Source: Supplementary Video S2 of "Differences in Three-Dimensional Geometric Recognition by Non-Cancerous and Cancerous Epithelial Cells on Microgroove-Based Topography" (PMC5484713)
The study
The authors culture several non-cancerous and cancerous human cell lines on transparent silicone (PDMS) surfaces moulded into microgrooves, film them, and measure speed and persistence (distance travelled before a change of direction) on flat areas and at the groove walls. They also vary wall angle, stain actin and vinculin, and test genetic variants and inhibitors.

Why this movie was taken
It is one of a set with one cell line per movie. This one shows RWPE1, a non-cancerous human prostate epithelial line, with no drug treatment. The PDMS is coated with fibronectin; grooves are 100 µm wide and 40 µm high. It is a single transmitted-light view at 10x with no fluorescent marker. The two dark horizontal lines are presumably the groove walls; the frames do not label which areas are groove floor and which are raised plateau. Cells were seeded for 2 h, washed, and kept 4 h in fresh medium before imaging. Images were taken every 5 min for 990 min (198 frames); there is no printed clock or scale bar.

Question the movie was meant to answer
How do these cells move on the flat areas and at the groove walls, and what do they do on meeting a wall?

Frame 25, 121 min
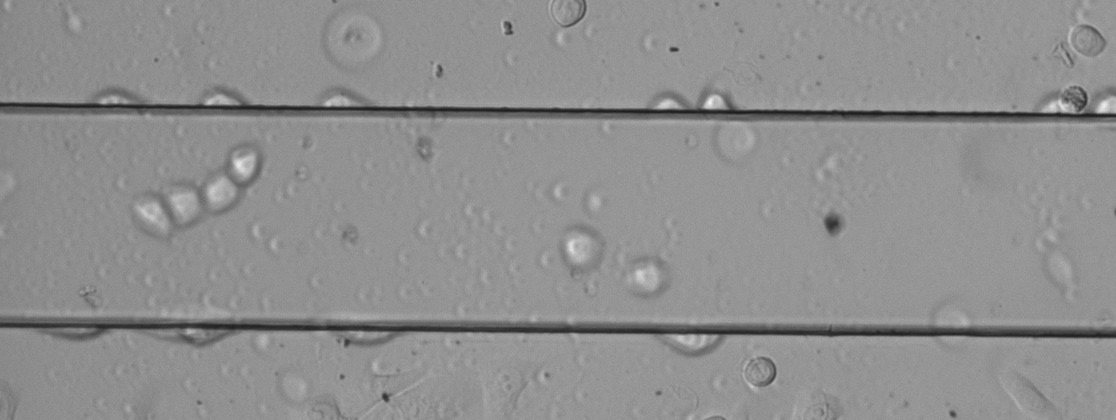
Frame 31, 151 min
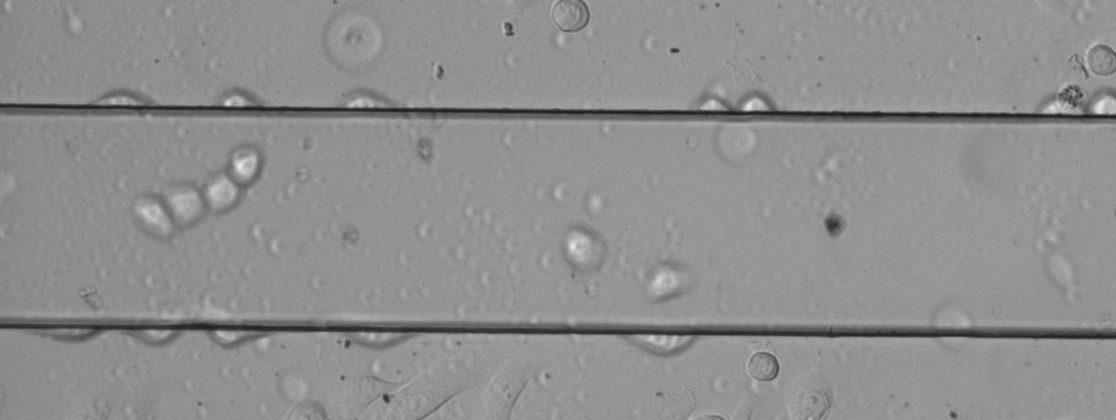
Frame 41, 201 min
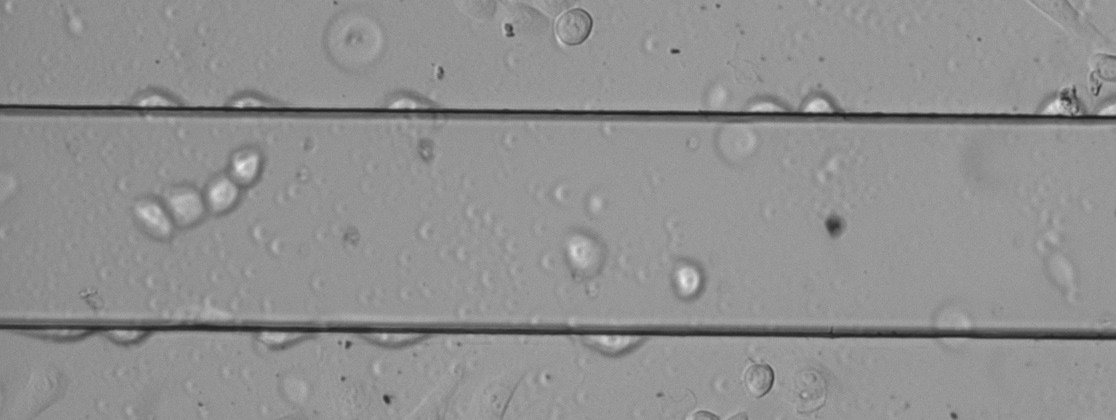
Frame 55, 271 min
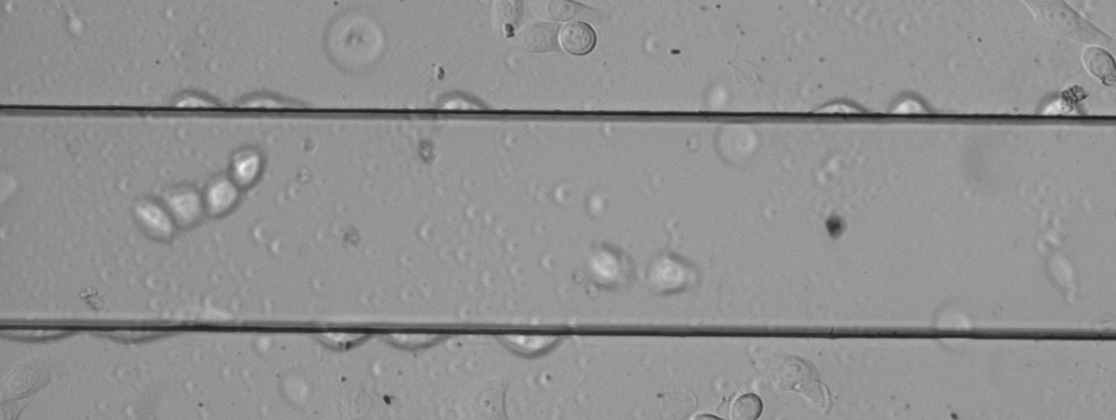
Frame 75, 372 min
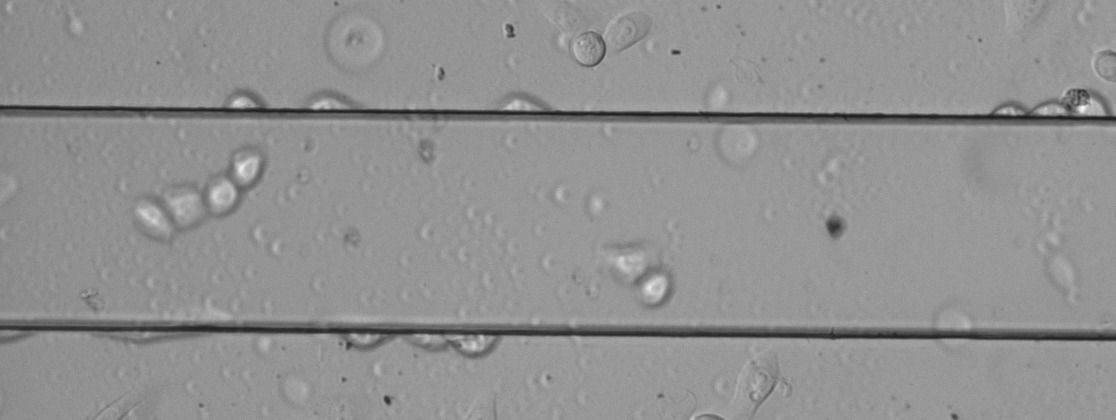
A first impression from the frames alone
A cell stays round for hours, furrows, then the furrow regresses into one large cell. A round cell occupies this region from about 121 min and looks round in the sampled pictures until it pinches between 392 and 412 min. The two small halves stay round and touching for over two hours, then become one large oval cell by 563 min with two nucleus-like outlines; that cell rounds again and drifts away. Mitotic rounding usually lasts about an hour, so four or more hours before furrowing suggests delayed mitosis or poor attachment. A failed abscission giving a binucleate cell is an inference, since no nuclear marker is present. A delayed mitosis, or weak traction that cannot pull the daughters apart, could link the long rounding to the late regression.

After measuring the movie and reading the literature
A dividing cell's halves merge back into one
In one cell of one movie, a human prostate cell pinched into two round halves that stayed together for about 75 minutes and then, within about five minutes, became one cell again, while the supposed four-hour delay before division is roughly halved because the movie shows every picture twice.

One event, with no markers, is the whole evidence: 1 of 2 clear divisions in this movie, and none of 3 clear divisions in the five other movies opened. None of the comparison pairs was followed for as long, so their normal outcome is weak evidence.

The event itself is real. Stepping through shows one round cell that elongates, pinches in two at frame 83, sits as two touching round halves to frame 112, and is a single oval cell at 113. Neighbours and debris are continuous, so no splice explains it.

The stated timing is probably twice too long. Every picture is shown twice. Fig. 1a is a crop of this movie and its time labels fit 5 min per distinct image, as Methods states. Speeds do not settle it: one wall cell then runs faster than the paper's mean, another matches it. On the corrected clock the furrow is at about 205 min and the merge at about 280.

Delayed mitosis is not supported. By eye the cell kept a nucleus-like outline until 140-160 min, leaving 45-65 min for mitosis, and another cell nearby stayed round without dividing.

Late regression is the best reading. The merged cell is parent-sized, about 19 um. Just before, left and right lobes changed width in opposite directions at two steps, though in the same direction at others. Summed sphere volumes of the halves fall below the parent, so volume is only roughly known. An open bridge, and two nuclei, are inferences; fusion after complete separation is not excluded.

The cause is untested. The halves never spread, unlike a daughter of the other clear RWPE1 division. But an RWPE2 pair also stayed round for several images, with a visible bridge for about ten, and did not merge while in view, so weak adhesion remains a guess.

The paper does not report it. I read the text and Methods and viewed Figs 1-4 and S2; none concerns division. The behaviour is known: fibroblasts on soft gels stay joined and then fuse (PMC4571092), and detached cells stall and can regress (PMC6702736). What remains new is one example in another cell line and setting. The frame duplication matters more to anyone measuring speeds or durations from this file.

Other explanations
1. Sisters fuse after complete abscission. For: halves look separate at frames 85-88; width changes are not consistently reciprocal. Against: merging by a retained bridge is simpler. Not separable without markers. About 0.15.
2. Overlap, or one daughter leaving focus. For: the lobe volume deficit shows shape or focus changes. Against: smooth single outline of parent size for over 10 distinct images. About 0.04.
3. Replacement or splice. Against: frame-by-frame continuity, ordinary global difference of 2.93 between frames 112 and 113. About 0.01.
4. Dying or blebbing cell, not a division. Against: near-equal halves, two nucleus-like areas later, no lysis. About 0.05.
5. Genuine mitotic delay preceding the failure (compatible with the leading claim). For: 125-185 min round before the furrow. Against: nucleus-like outline to about 140 min. About 0.1.

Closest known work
Nearest, PMC4571092 (passages opened): fibroblasts on soft gels furrow, stay joined by midbodies, then presumptive daughters fuse; about 23% binucleate. Same: sequence. Differs: fibroblasts, stiffness varied, markers, counts.
PMC6702736 (passages opened): detached BJ fibroblasts stay bilobed and some become binucleate by furrow regression; it says detached non-transformed epithelial cells also stall late. Differs: suspension, markers, longer times.
PMC3741384 and PMC3742740 (abstract openings only): adhesion or integrin dependence of cytokinesis.
LEFT AS NEW: one unmarked example in RWPE1 on fibronectin-coated PDMS; no such report in the searches made.

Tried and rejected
Threshold segmentation failed; replaced by outline fits (failing at frame 81) and transverse widths. Splice and replacement rejected. A 10-min interval is disfavoured, not excluded (speeds are mixed). Upper right wall unscorable. RWPE2 pair as a control was cut off by leaving the view. Wall effect untestable: the event was on the flat area.

